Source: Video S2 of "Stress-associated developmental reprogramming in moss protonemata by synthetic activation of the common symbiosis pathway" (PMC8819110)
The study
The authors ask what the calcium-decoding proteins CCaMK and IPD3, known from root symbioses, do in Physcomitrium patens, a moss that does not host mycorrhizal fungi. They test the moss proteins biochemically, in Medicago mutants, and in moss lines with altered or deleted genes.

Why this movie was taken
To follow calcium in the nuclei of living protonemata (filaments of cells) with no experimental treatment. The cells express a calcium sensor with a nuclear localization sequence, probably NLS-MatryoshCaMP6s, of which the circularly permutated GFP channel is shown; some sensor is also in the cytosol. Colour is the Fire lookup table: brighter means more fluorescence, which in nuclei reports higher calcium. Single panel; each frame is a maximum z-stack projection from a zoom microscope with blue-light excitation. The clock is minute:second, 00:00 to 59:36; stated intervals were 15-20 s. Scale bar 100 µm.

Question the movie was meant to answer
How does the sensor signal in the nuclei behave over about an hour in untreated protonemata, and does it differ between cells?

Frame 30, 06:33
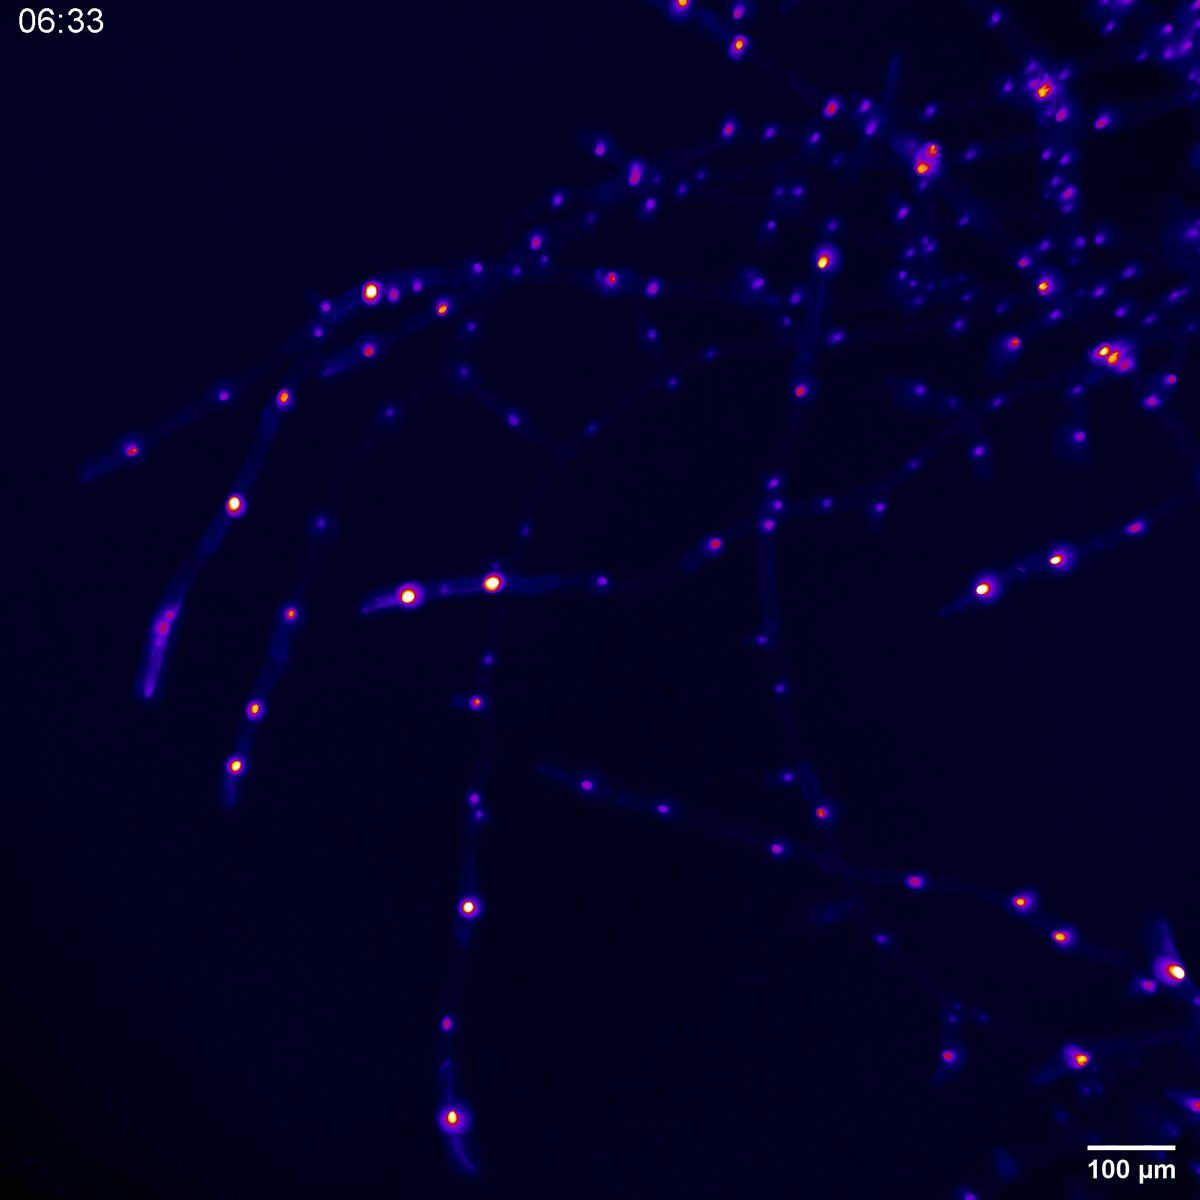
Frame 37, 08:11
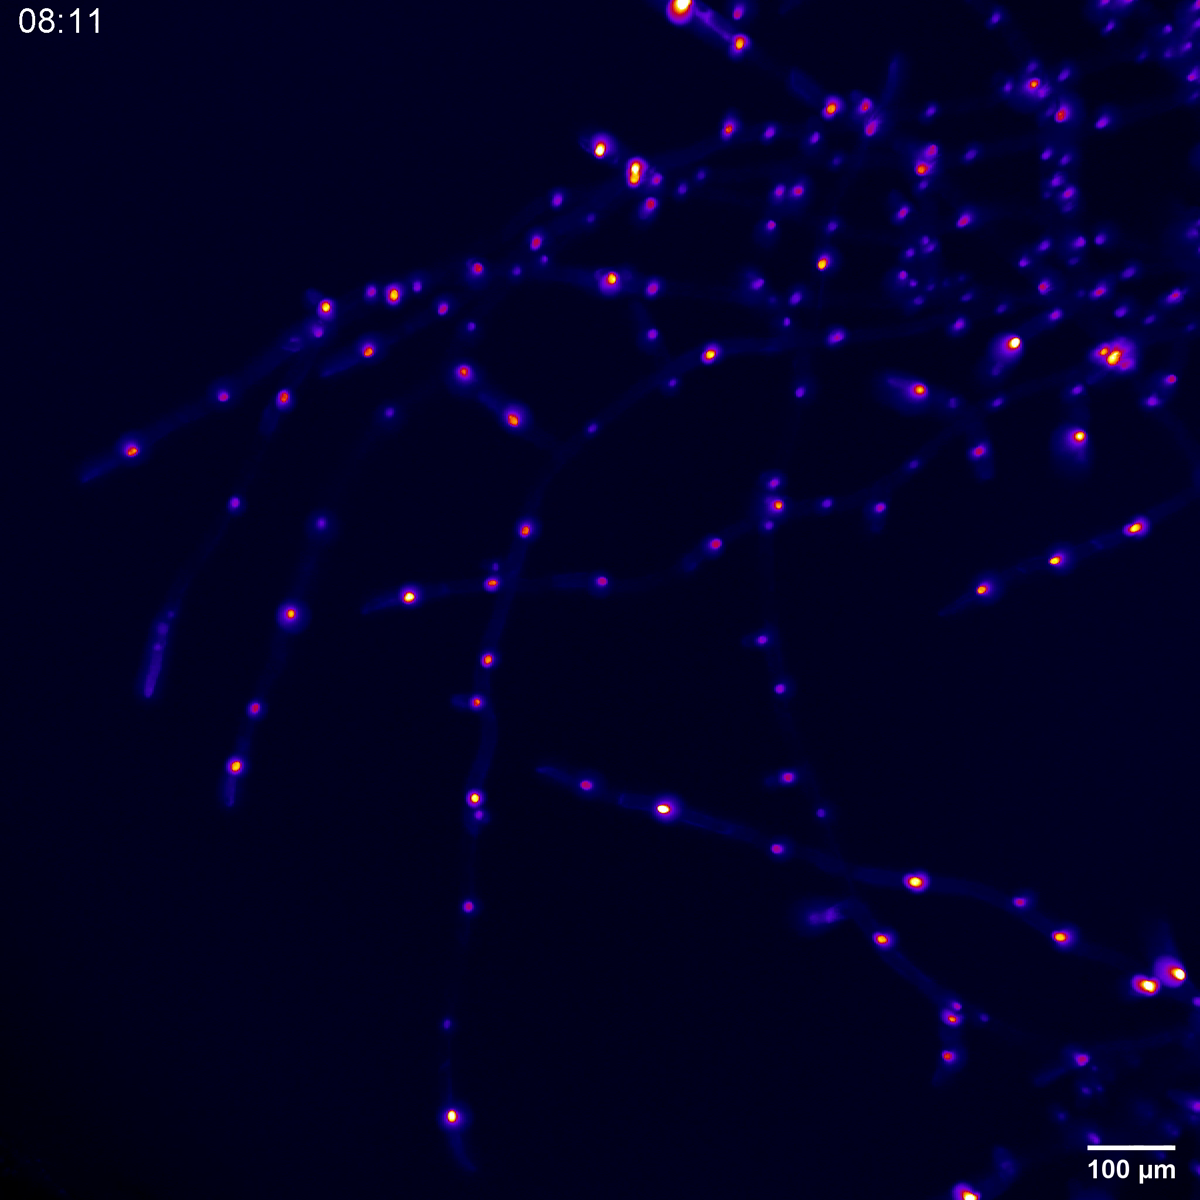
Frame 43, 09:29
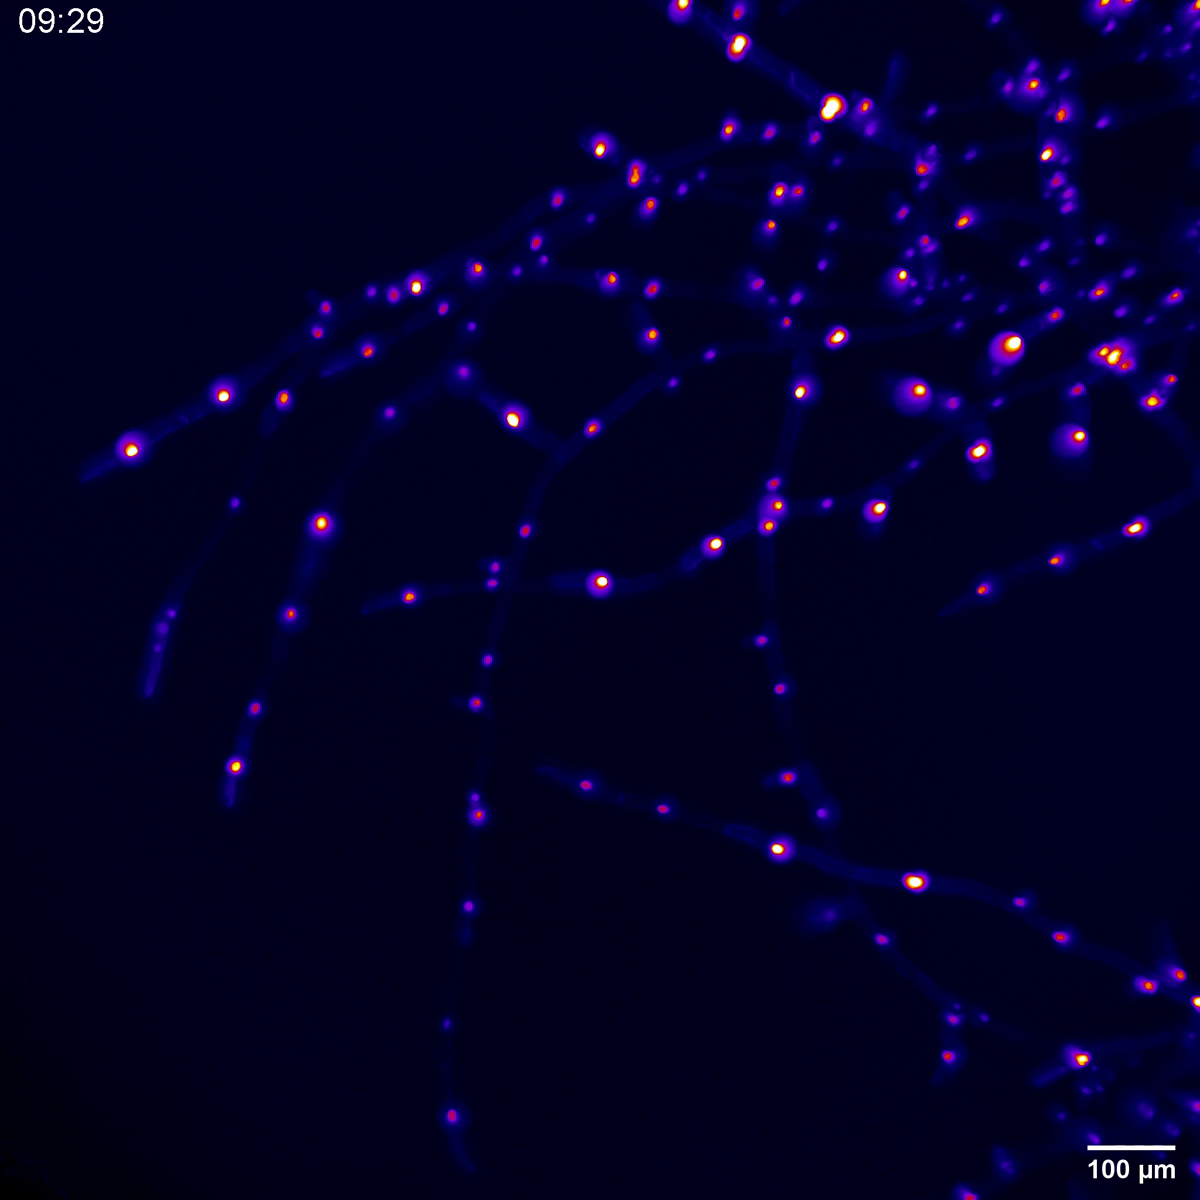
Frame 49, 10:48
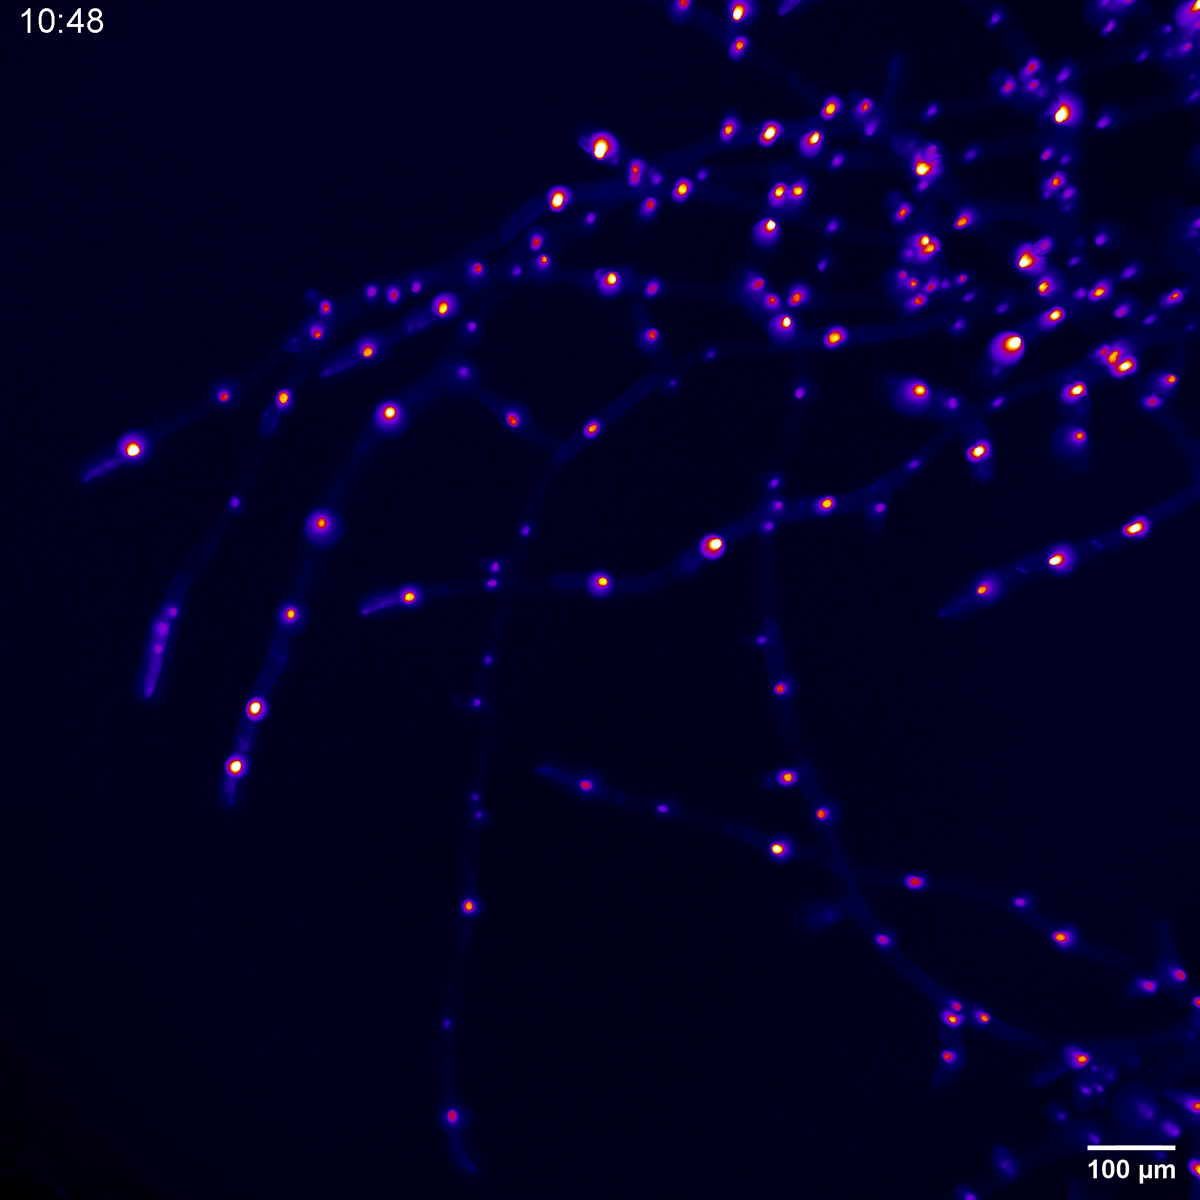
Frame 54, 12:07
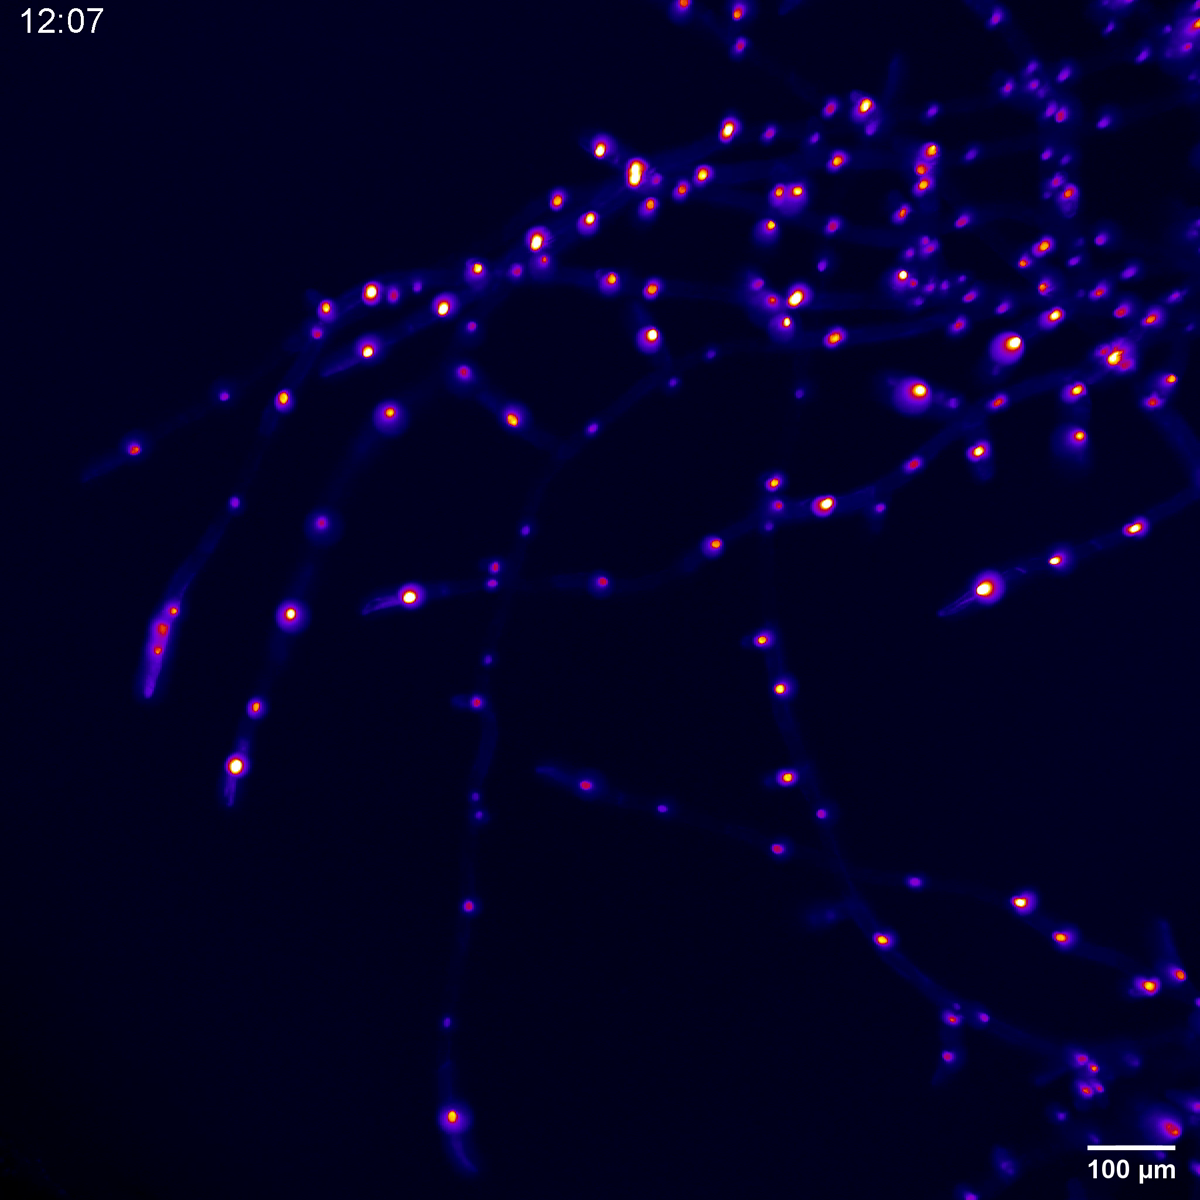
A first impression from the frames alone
Early surges fill the cytosol, whereas late plateaus look largely confined to the nucleus. Near 04:54 and 11:47 the short filament's apical cell shows a very bright nucleus with strong cytosolic signal reaching its tip, and rounded network-edge cells have broad halos near 09:29. From about 40:36 the brightest network nucleus stays intense with only a narrow surround. The short filament's tip nucleus is also bright at 18:20-26:51 without its earlier flare. Inference: the cells may switch from whole-cell calcium influx or release to nuclear-envelope release, which would matter for CCaMK in the nucleus. Differences in cytosolic sensor amount and focus could also explain it.

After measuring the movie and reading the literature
Fast whole-cell calcium spikes stop, slow nuclear glow follows
In two films of untreated moss filaments, the fast calcium spikes in all 13 tip cells measured died away during an hour of imaging while their nuclei often stayed or slowly became bright, but there is no good evidence that these cells switched to releasing calcium only at the nucleus.

The reader saw early calcium surges fill moss cells while late bright nuclei looked isolated, and proposed a switch to nuclear-envelope release. The early filling is real. The switch cannot be tested directly here, because there is no cytosolic sensor, reference channel or low-light control; the one indirect test is mixed.

Fast activity does end. In the short filament's apical cell, signal reaches the tip at 4.9 and 11.5 min and then no more. The last tip transient falls at 16-31 min in 7 of 7 apical cells, and 6 of 6 in Video S1 are quiet by 44 min. Over 167 nuclei, fast spikes decline from 154 to about 20 per five minutes, and slow humps follow.

Is the late state more nuclear? At matched nuclear brightness, early cytosol exceeds late cytosol in 7 of 7 apical cells, clearly in four, though in the reader's own cell by only one per cent. That favours the reader. But between early transients the difference mostly vanishes: late cytosol is lower in 3 of 7 apical cells and 3 of 19 cells overall. In Video S1 it is higher late in 5 of 6. Chloroplast autofluorescence may inflate these late values, so a hidden fall is not excluded, and two late nuclear rises had almost no cytosolic counterpart. The reader's other evidence fails: halos are largely defocused nuclear light, and the late network nucleus was just as bright and narrow at 9.6 min.

The order within early spikes is suggestive. The tip leads the nuclear proxy in 31 of 37 transients, by at least a frame in 22. One tempting idea, that moss nuclei ignore small tip transients, holds for 23 of 26 events in three Video S1 cells, but only 6 of 14 in the other three and 3 of 37 in Video S2. Distance and focus could explain the three cells.

The source paper reports spontaneous nuclear spiking, cytosolic sensor and possible light stress, and plots nuclei whose spiking dies down. It does not compare cytosol with nucleus in what I read. The nearest known work shows local and spreading tip waves, and blue-light sensitivity, in the same moss; nucleus-sparing cytosolic oscillations are known in Medicago.

What is left is modest: in 13 of 13 apical cells across two films, fast transients cease during imaging, and nuclei often remain or become bright. Light stress is the likely cause but is inferred. A change in calcium source is unproven.

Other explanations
Switch to nuclear-envelope release (about 12%). For: early cytosol excess, clear in 4 of 7 apical cells; near-silent cytosol in late rises of cells 38 and 13; lower dC/dN late. Against: absent in quiet frames (4 of 7 apical and 16 of 19 overall not lower late), in cells 14 and 12, and in 5 of 6 S1 cells. Not excluded, because autofluorescence could hide a fall.
Purely optical or display artefact (about 8%). For: saturation and halo. Against: tip flares lie 28-45 px from the nucleus with structure along the cell.
Loss of cytosolic sensor, bleaching, or slow import of NLS sensor into nuclei (about 10%, as main cause). Against loss: resting cytosol does not fall in most cells, again subject to autofluorescence. Import or bleaching could still explain slow nuclear changes; not testable here.
Tip outgrowth: not seen beyond 3 px in 6 of 6 tips.

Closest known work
Nearest: PMC12944216 (opened, passages): P. patens with cytosolic GCaMP6f; tip waves that spread basally over about 1 min, tip events that subside locally, synchronous events, and blue-light-triggered spontaneous waves under some conditions. Same cytosolic behaviour. Left as new here: comparison with the nucleus in the same moss cell, and the ending of tip transients while nuclei remain bright.
PMC5835324 (opened, passages): Medicago dual sensors; CO8/ATP cytosolic oscillations not entering the nucleus, and Nod-factor spikes mostly nucleus first. Uncoupling known; order opposite to that suggested here.
PMC6814746 (opened, passages): Arabidopsis root signals occur first in the nucleus. Different tissue and order.
PMC5613247 (opened, passages): nuclear and cytosolic stress signals independent in Arabidopsis roots. Same idea of separate compartments; elicited, not spontaneous.
PMC5595717 (opened, passages): GCaMP3 in Physcomitrella; local touch response, no nuclear timing seen.
Bascom 2018, Galotto 2020, Kleist 2017: not opened, seen only as cited by the source.

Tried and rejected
Halo width as cytosolic calcium. Late narrow surround as new for the network nucleus: same early. Lower late cytosol as a lasting state: only 3 of 7 apical and 3 of 19 overall when early transients are excluded. General filtering by the nucleus: 3 of 37 in S2. Consistent wave direction along filaments: not found in S2. Tip outgrowth: none beyond 3 px. Not usable: S1 cell 41, nuclear trace flat at 122-123. The first S1 matched test gave late cytosol lower in cells 80 and 50, each with 1 early frame. Lags run from -0.37 to 1.26 min (halo) and -3.92 to 1.32 min (clipped nucleus) at about 20 s sampling, so no speed is claimed.

